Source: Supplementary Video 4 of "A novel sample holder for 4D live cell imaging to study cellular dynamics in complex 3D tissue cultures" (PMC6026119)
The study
The authors 3D-print a holder that hangs a porous membrane insert (3 µm pores) just above a glass-bottom dish, so that live human lung co-cultures can be filmed by confocal microscopy without fixation or removing the membrane.

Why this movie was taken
Rhodamine B-labelled silica particles (from the text, the 260 nm ones at 20 µg/mL) were added to the model and imaging began immediately. Cyan: A549 epithelial cells. Red: monocyte-derived macrophages on the upper (apical) side and monocyte-derived dendritic cells on the lower (basal) side; both appear to carry the same dye (DiD), so only position tells them apart. Yellow: silica particles. Single-panel 3D rendering of z-stacks (2 µm slices), one every 20 min; the printed clock runs from 0 to about 16 h 40 min. The viewpoint changes, from side-on to oblique, and the scale bar with it (30 µm in the first frame, 50 µm in the last). The printed Time colour bar is not explained.

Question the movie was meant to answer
Where are the particles over time, relative to the cell types and the two sides of the membrane?

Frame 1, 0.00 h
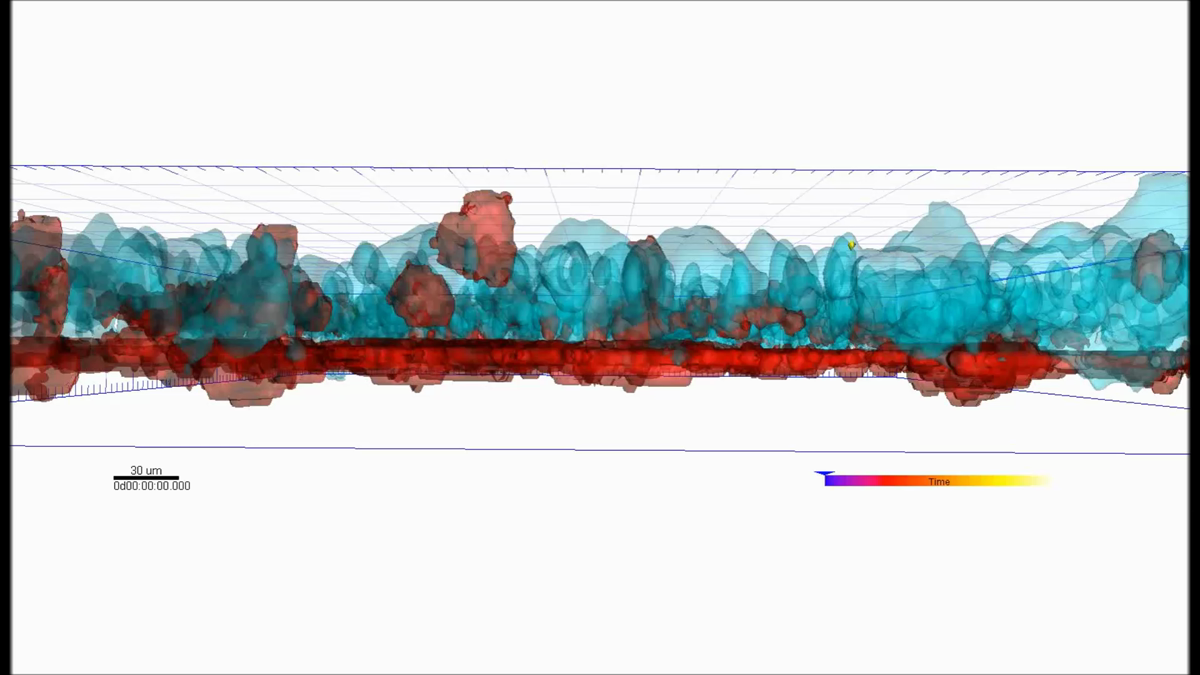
This co-culture rebuilds the lung's air-blood barrier: A549 cells stand in for alveolar epithelium, macrophages patrol its apical surface, and dendritic cells sit beneath the porous membrane. In the lung, macrophages engulf most deposited particles, the epithelium limits passage, and dendritic cells sample what reaches them. The experiment asks which of these cells meets the silica, and whether any crosses to the basal side.

At time zero the barrier is assembled but almost unchallenged. The A549 cells form a crowded, uneven layer. Its domed tops may mean piling up, as expected of a tumour line, although axial blur in a z-stack stretches every object vertically. DiD-labelled macrophages, identified by their apical position, are rounded; one stands above the epithelium and others are lodged among its cells, perhaps already squeezing between them. Below, dendritic cells probably account for the bulges under the membrane. The nearly continuous DiD band is the membrane plane seen almost edge-on, so it probably stacks many separate cells along the line of sight; dye held on the membrane could add to it.

Only one silica signal shows clearly, at the epithelium's apical surface, and none is visible basally; A549 signal could hide others within the layer. This fits particles just added and still settling; single 260 nm particles may escape the rendering, so this spot is probably a cluster. Contact does not yet mean uptake.

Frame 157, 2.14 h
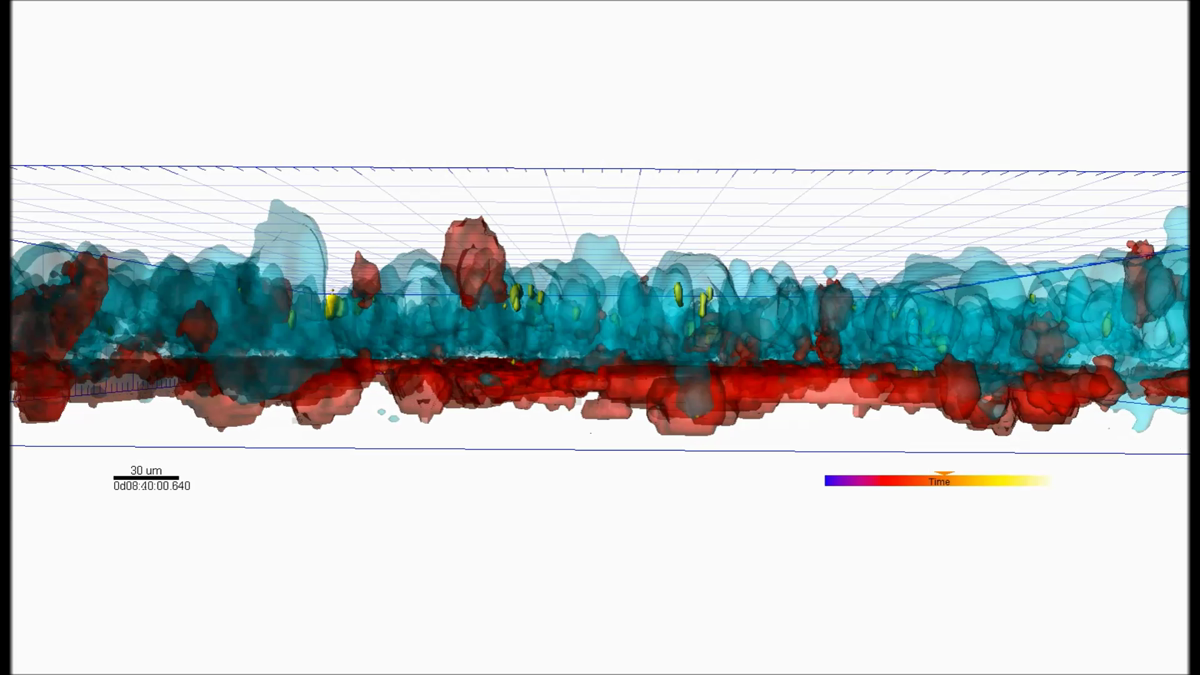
By 8 h 40 min on the printed clock, silica has reached many more sites, and nearly all of what we can detect is still above the membrane, so the epithelium appears to be retaining it. One large cluster appears at 2 h 20 min and sinks deeper among the A549 cells by 4 h, by more than the slight downward drift of the whole culture, so it is probably settling into the layer. It then holds its place in every view through 8 h 20 min and is absent only now. A single missing view is more likely a lapse in detection than breakup or clearance. From about 4 h 40 min, smaller clusters appeared, and several now lie in the upper epithelium, some beside macrophages; A549 signal probably hides deeper ones. Settling, aggregation or concentration in endosomes could all make particles visible; axial blur prevents separating contact from uptake.

The large apical macrophage stays near its site while its outline changes, consistent with probing. Beneath the membrane, presumed dendritic cells bulge more prominently, but without clear silica signal there, their change cannot be attributed to particles. A549 signal overlapping one bulge might reflect debris uptake, dye transfer or superposition.

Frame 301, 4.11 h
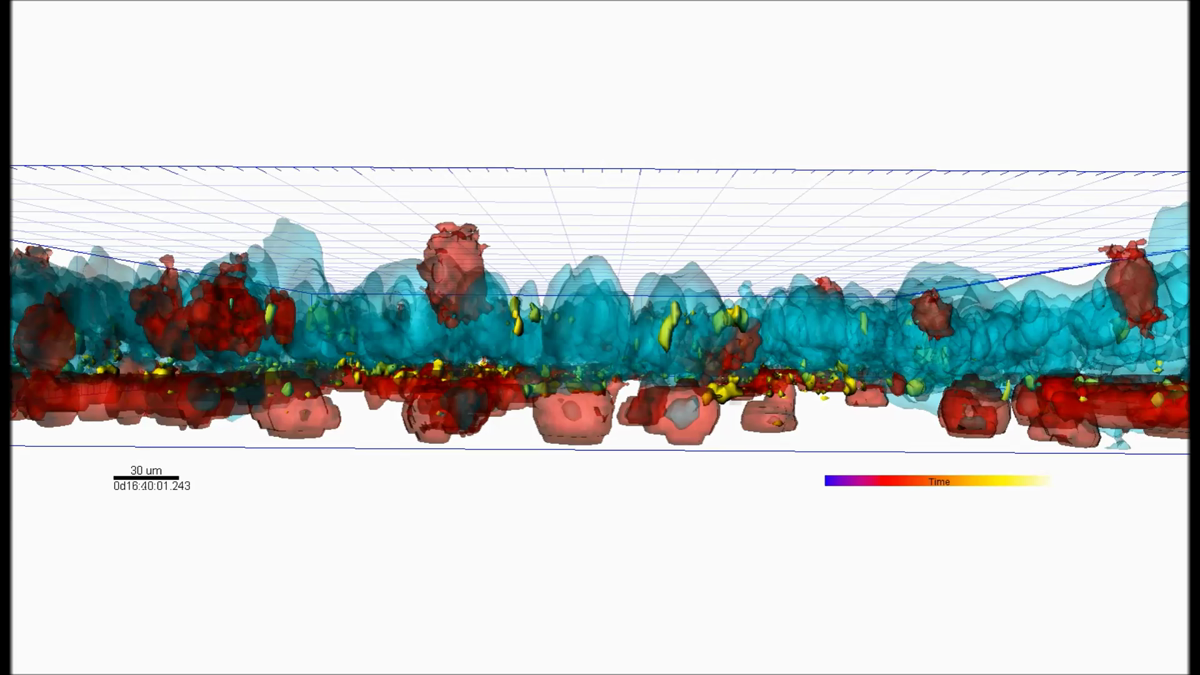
Silica is now accumulating at the membrane, so the epithelium no longer looks like an effective barrier, as it did at 8 h 40 min. A few spots were present there by 10 h, more by 12 h 40 min, and by 16 h 40 min they line much of the interface, some overlapping the upper parts of presumed dendritic cells. The large cluster that was missing at 8 h 40 min is back by 9 h and recurs near the same place until at least 16 h, dropping out of some views, so it was neither cleared nor seen travelling down. Particles below detection may therefore cross by transcytosis, through leaky junctions (A549 cells seal poorly in other studies) or inside macrophages, then collect at the pores. Dye leaching or bleed-through could also contribute. Overlap does not prove dendritic uptake.

Within the epithelium, DiD-positive cells, probably macrophages, increasingly crowd around one silica cluster that persists from about 11 h 20 min, consistent with recruitment and attempted engulfment. Below, the DiD band has opened into gaps between rounded bulges, suggesting that dendritic cells rounded up or moved. Dye loss from the membrane is possible, and as the culture sinks the membrane is seen slightly from above rather than edge-on, which by itself exposes gaps between cells.

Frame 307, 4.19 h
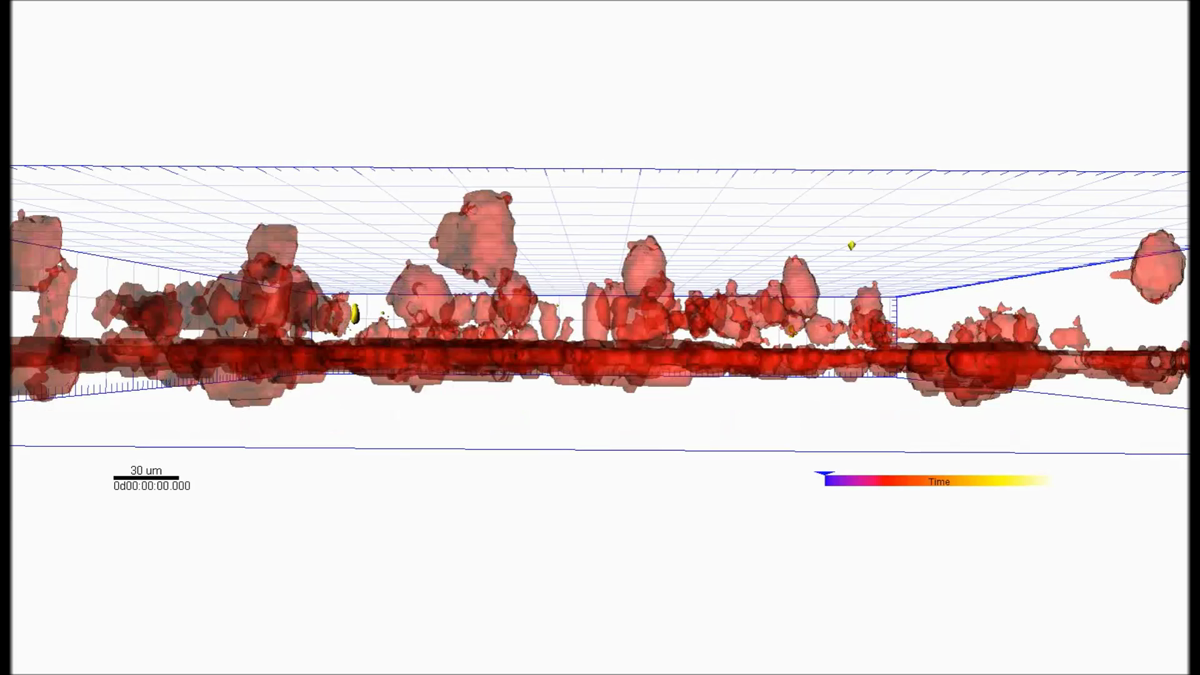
This is the starting state again, not a loss of epithelium: the clock is back at zero and the A549 channel is hidden, so the DiD-labelled cells and silica can be seen without the epithelium covering them. Macrophages were probably already inside the epithelial layer when particles arrived, since many DiD-positive bodies lie just above the membrane beneath the taller apical cells. The small, irregular ones could instead be macrophage processes, debris, dye taken up by A549 cells, or dendritic cells reaching through the pores.

Some silica is already within the layer at time zero: besides the high apical spot, a larger cluster that A549 signal had covered sits at epithelial depth beside a DiD-positive cell, with a few specks nearby. The membrane is still nearly free of silica signal, which supports real accumulation there by 16 h 40 min. Because macrophages were embedded from the start, their later crowding is weaker evidence for recruitment. The basal bulges are fewer and shallower than at the end, consistent with later rounding of dendritic cells.

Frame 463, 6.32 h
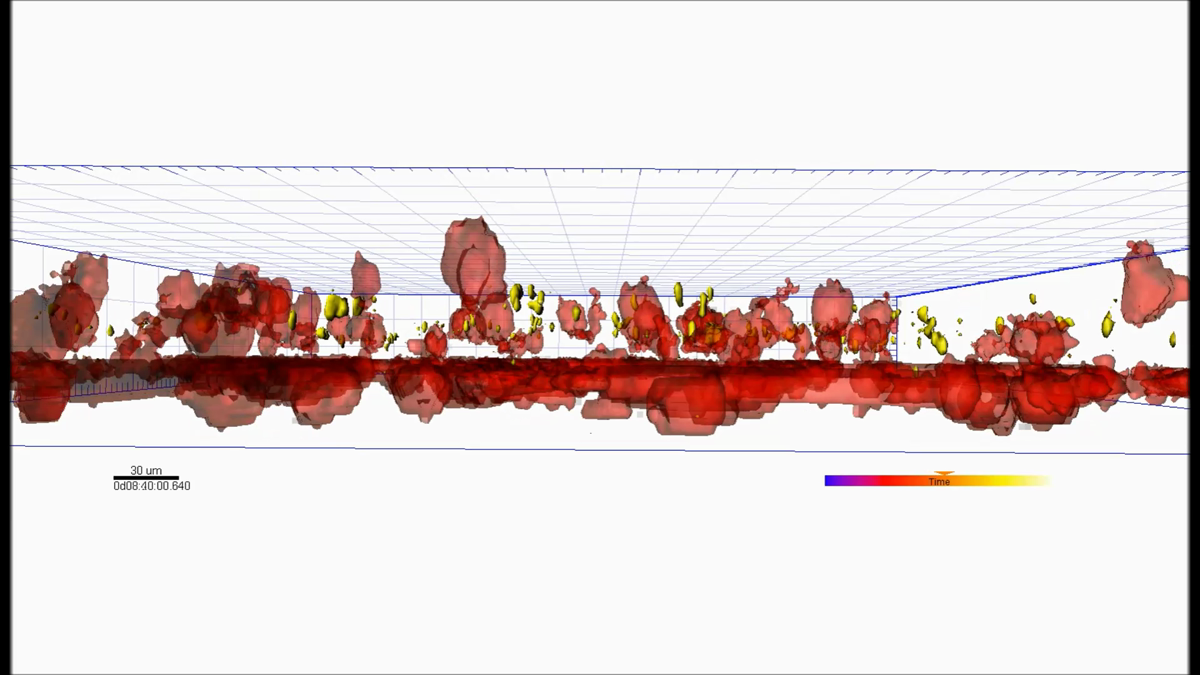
With the A549 cells hidden, the silica proves to be spread through the epithelial layer rather than held mainly by macrophages. Many clusters at 8 h 40 min lie in gaps without DiD, in the middle or lower epithelium, so they are probably inside A549 cells or between them; in another study A549 cells took amorphous silica into their cytoplasm (PMC3479067). Others are seen through DiD-positive bodies, as expected if macrophages have engulfed some, though a particle behind a translucent cell would look similar.

Visible silica rises slowly at first, then roughly doubles between 5 h 40 min and 8 h 40 min, fitting gradual settling and endosomal concentration. The large cluster appears at 2 h 20 min and stays at nearly the same place through 8 h 20 min with no macrophage around it. Only a smaller remnant shows at 8 h 40 min, and no cell is seen to engulf it, so a lapse in detection is more likely than clearance.

Macrophages keep changing shape and place. Presumed dendritic cells bulge progressively below the membrane, before any clear basal silica, favouring a cause other than particle contact, although the dense DiD band could hide some.

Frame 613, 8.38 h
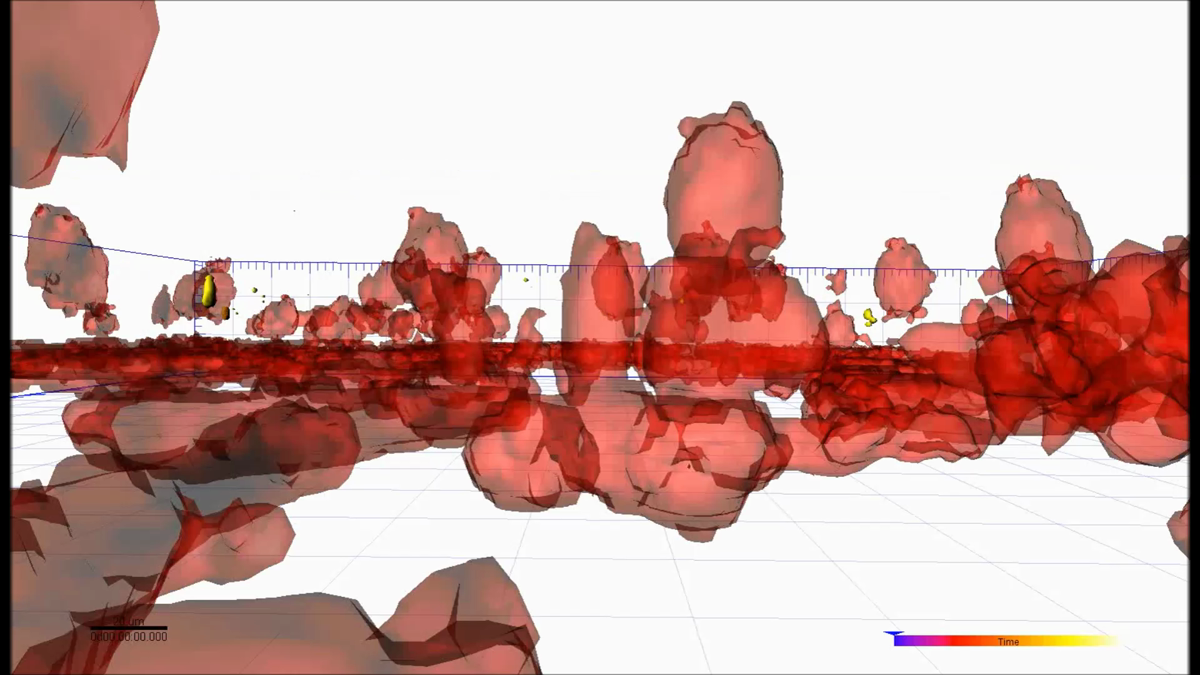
With the A549 cells hidden, silica keeps building within the epithelial layer, while a second population gathers at the membrane. Spots increase along the DiD band from about 10 h 20 min, and by 16 h 40 min they make up roughly a quarter of the silica area in view. Below it there is very little: one speck low in the basal space at 10 h 40 min, another under a presumed dendritic cell at 14 h, each seen once, and a few signals on the upper parts of bulges by 15 h 40 min. Limited crossing is therefore possible, but neither a lasting basal population nor uptake is shown. The membrane's 3 µm pores would not exclude 260 nm silica, so particles may stick to it on either side.

Above it, a macrophage cluster keeps a silica deposit against or within it from 11 h 20 min, strengthening the case for capture, while much silica still lies outside DiD-positive cells.

The clock is now back at zero, viewed from closer. The silica again is sparse, with one cluster already overlapping a probable macrophage. Broad DiD-positive sheets fit initially spread dendritic cells. From here the eye is slightly above the membrane, so nearer parts of it appear lower: a low position no longer means basal.

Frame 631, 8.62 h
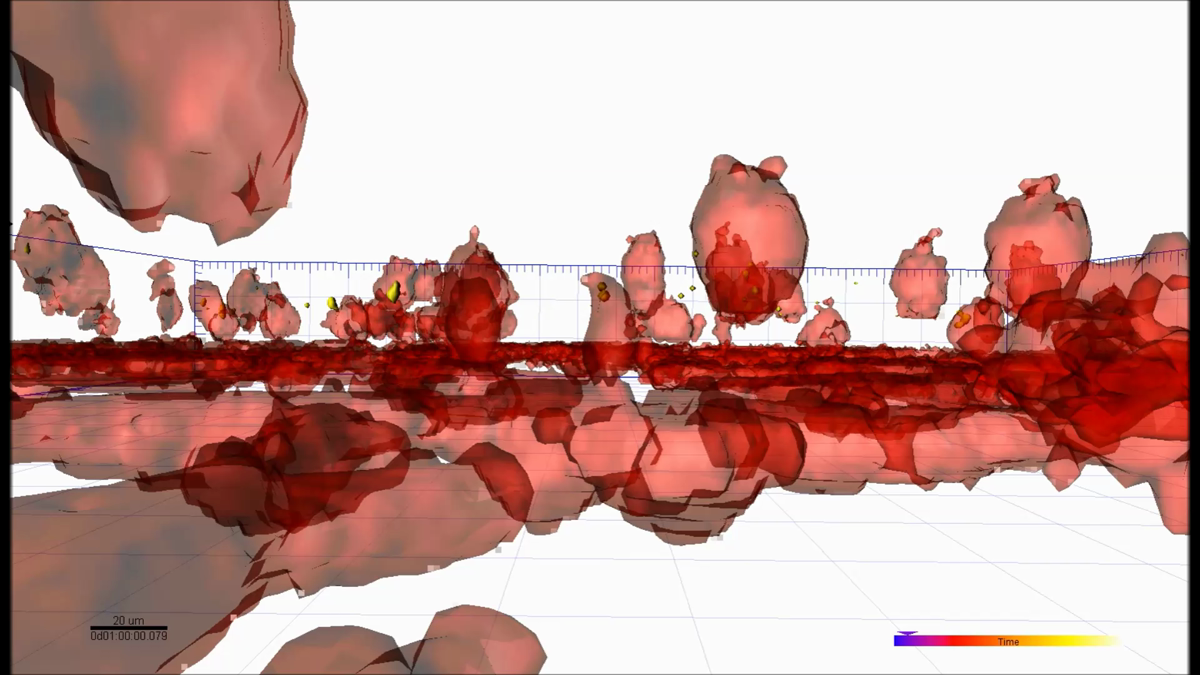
Macrophages look motile from the first hour and are already well placed to meet silica, which stays confined to the epithelial layer above the membrane. Between time zero and 1 h on the printed clock, the tall central macrophage loses the broad DiD-positive bodies linking it to the membrane, mostly between 20 and 40 min, and then stands rounded above a gap. Either it pulled in its base or neighbouring cells moved away.

Silica forms more, smaller clusters. By 1 h several are seen through DiD-positive bodies, including two spots near the tip of a curved one, whereas others lie free. Early capture is plausible, but 20 min steps prevent tracing any cluster with confidence, and a body in front would look the same.

Presumed dendritic cells keep changing outline but still form broad sheets, with no clear basal silica. They therefore seem to remodel before particles reach them, although a sideways shift of the sample, magnified nearest the viewer, accounts for some of the apparent movement.

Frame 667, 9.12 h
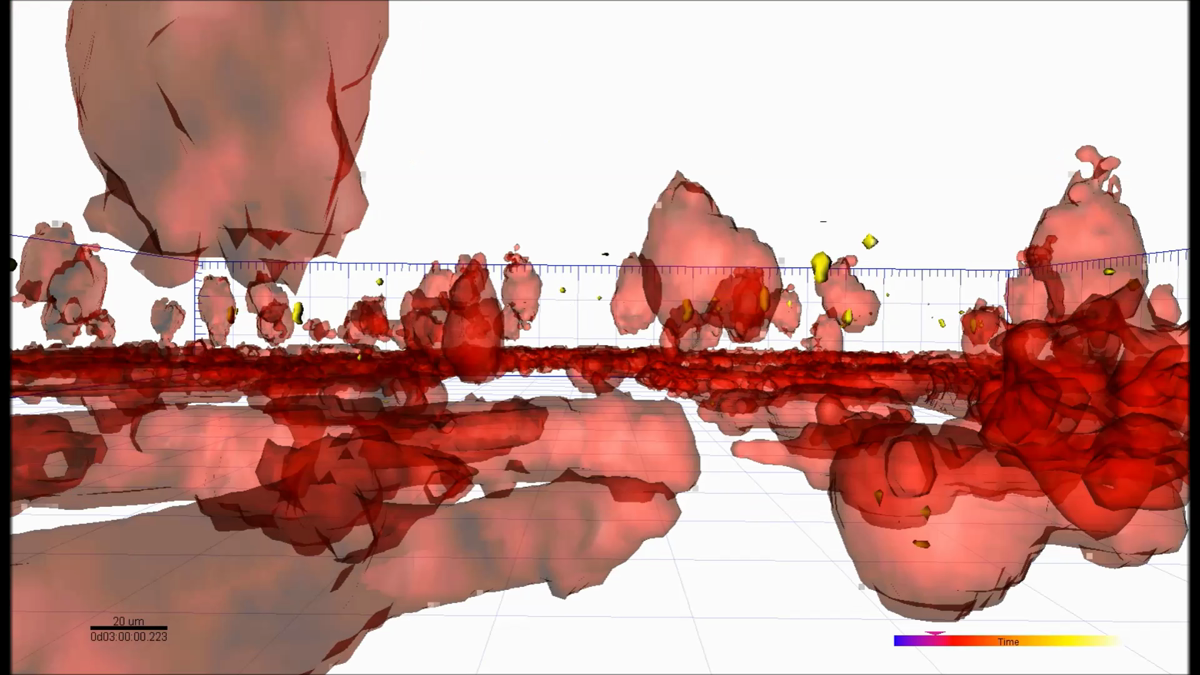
Silica lies along the same line of sight as a presumed dendritic cell by 3 h on the printed clock, but this does not place it basally. Three small spots, seen through a bulge low in the view, were absent 20 min earlier. The wide pores could pass such particles. However, this close view looks slightly down on the membrane, so the spots could lie at the membrane or above it nearer the viewer, and the side-on view at this time shows none below the DiD band, though that dense band could hide them.

That bulge belongs to a broad sheet at membrane level or below that is dividing: a notch appears at 2 h 20 min and widens into a gap, with a deeper, rounded mass on one side. Dendritic cells are probably retracting or moving apart, starting before the spots appear.

Apically, silica builds up around the central macrophage from 2 h as it broadens, consistent with cell spreading or a neighbour pressing against it. Elsewhere, one spot stays with the same small DiD-positive body throughout, favouring attachment or uptake over chance overlap; its position at the edge by 3 h leaves internalisation open.

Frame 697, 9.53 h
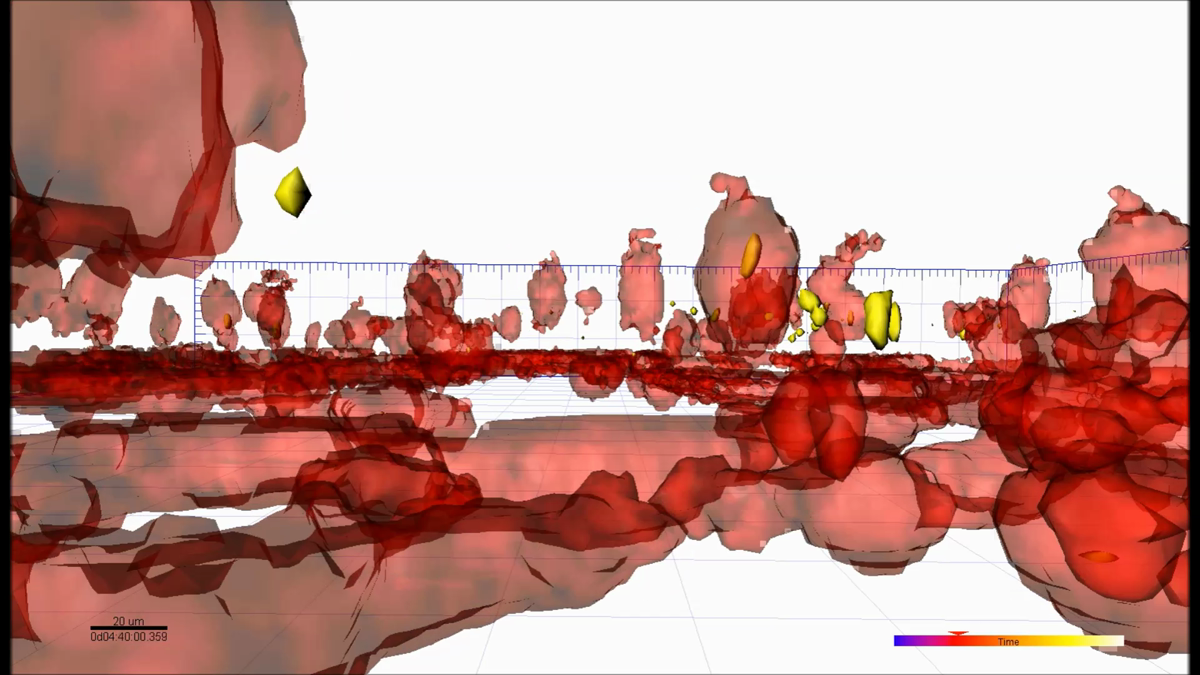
Silica keeps reappearing in line with a presumed dendritic cell mass, but whether it has crossed remains open. Spots recur within the outline of the deep bulge at 3 h 20 min and 3 h 40 min, are absent at 4 h, then return at 4 h 20 min and 4 h 40 min. Their changing number and position prevent tracing a particle, and the slightly downward view allows them to lie at the membrane rather than in the cell; the side-on view at 3 h 40 min shows none below the DiD band.

The sheet's division was temporary: the gap narrows and is bridged by 4 h, then rounded bodies crowd the junction. My retraction reading was therefore too simple; dendritic cells probably extend, meet and round up repeatedly, though overlap in depth could also close the gap.

Above the membrane, the central macrophage loses its broad shoulder and rounds up with silica seen through it throughout, favouring capture, while larger clusters build beside it. The small DiD-positive body keeps its spot, now within its outline, strengthening the case for uptake. The nearest apical macrophage extends a lobe from 4 h 20 min, consistent with probing.

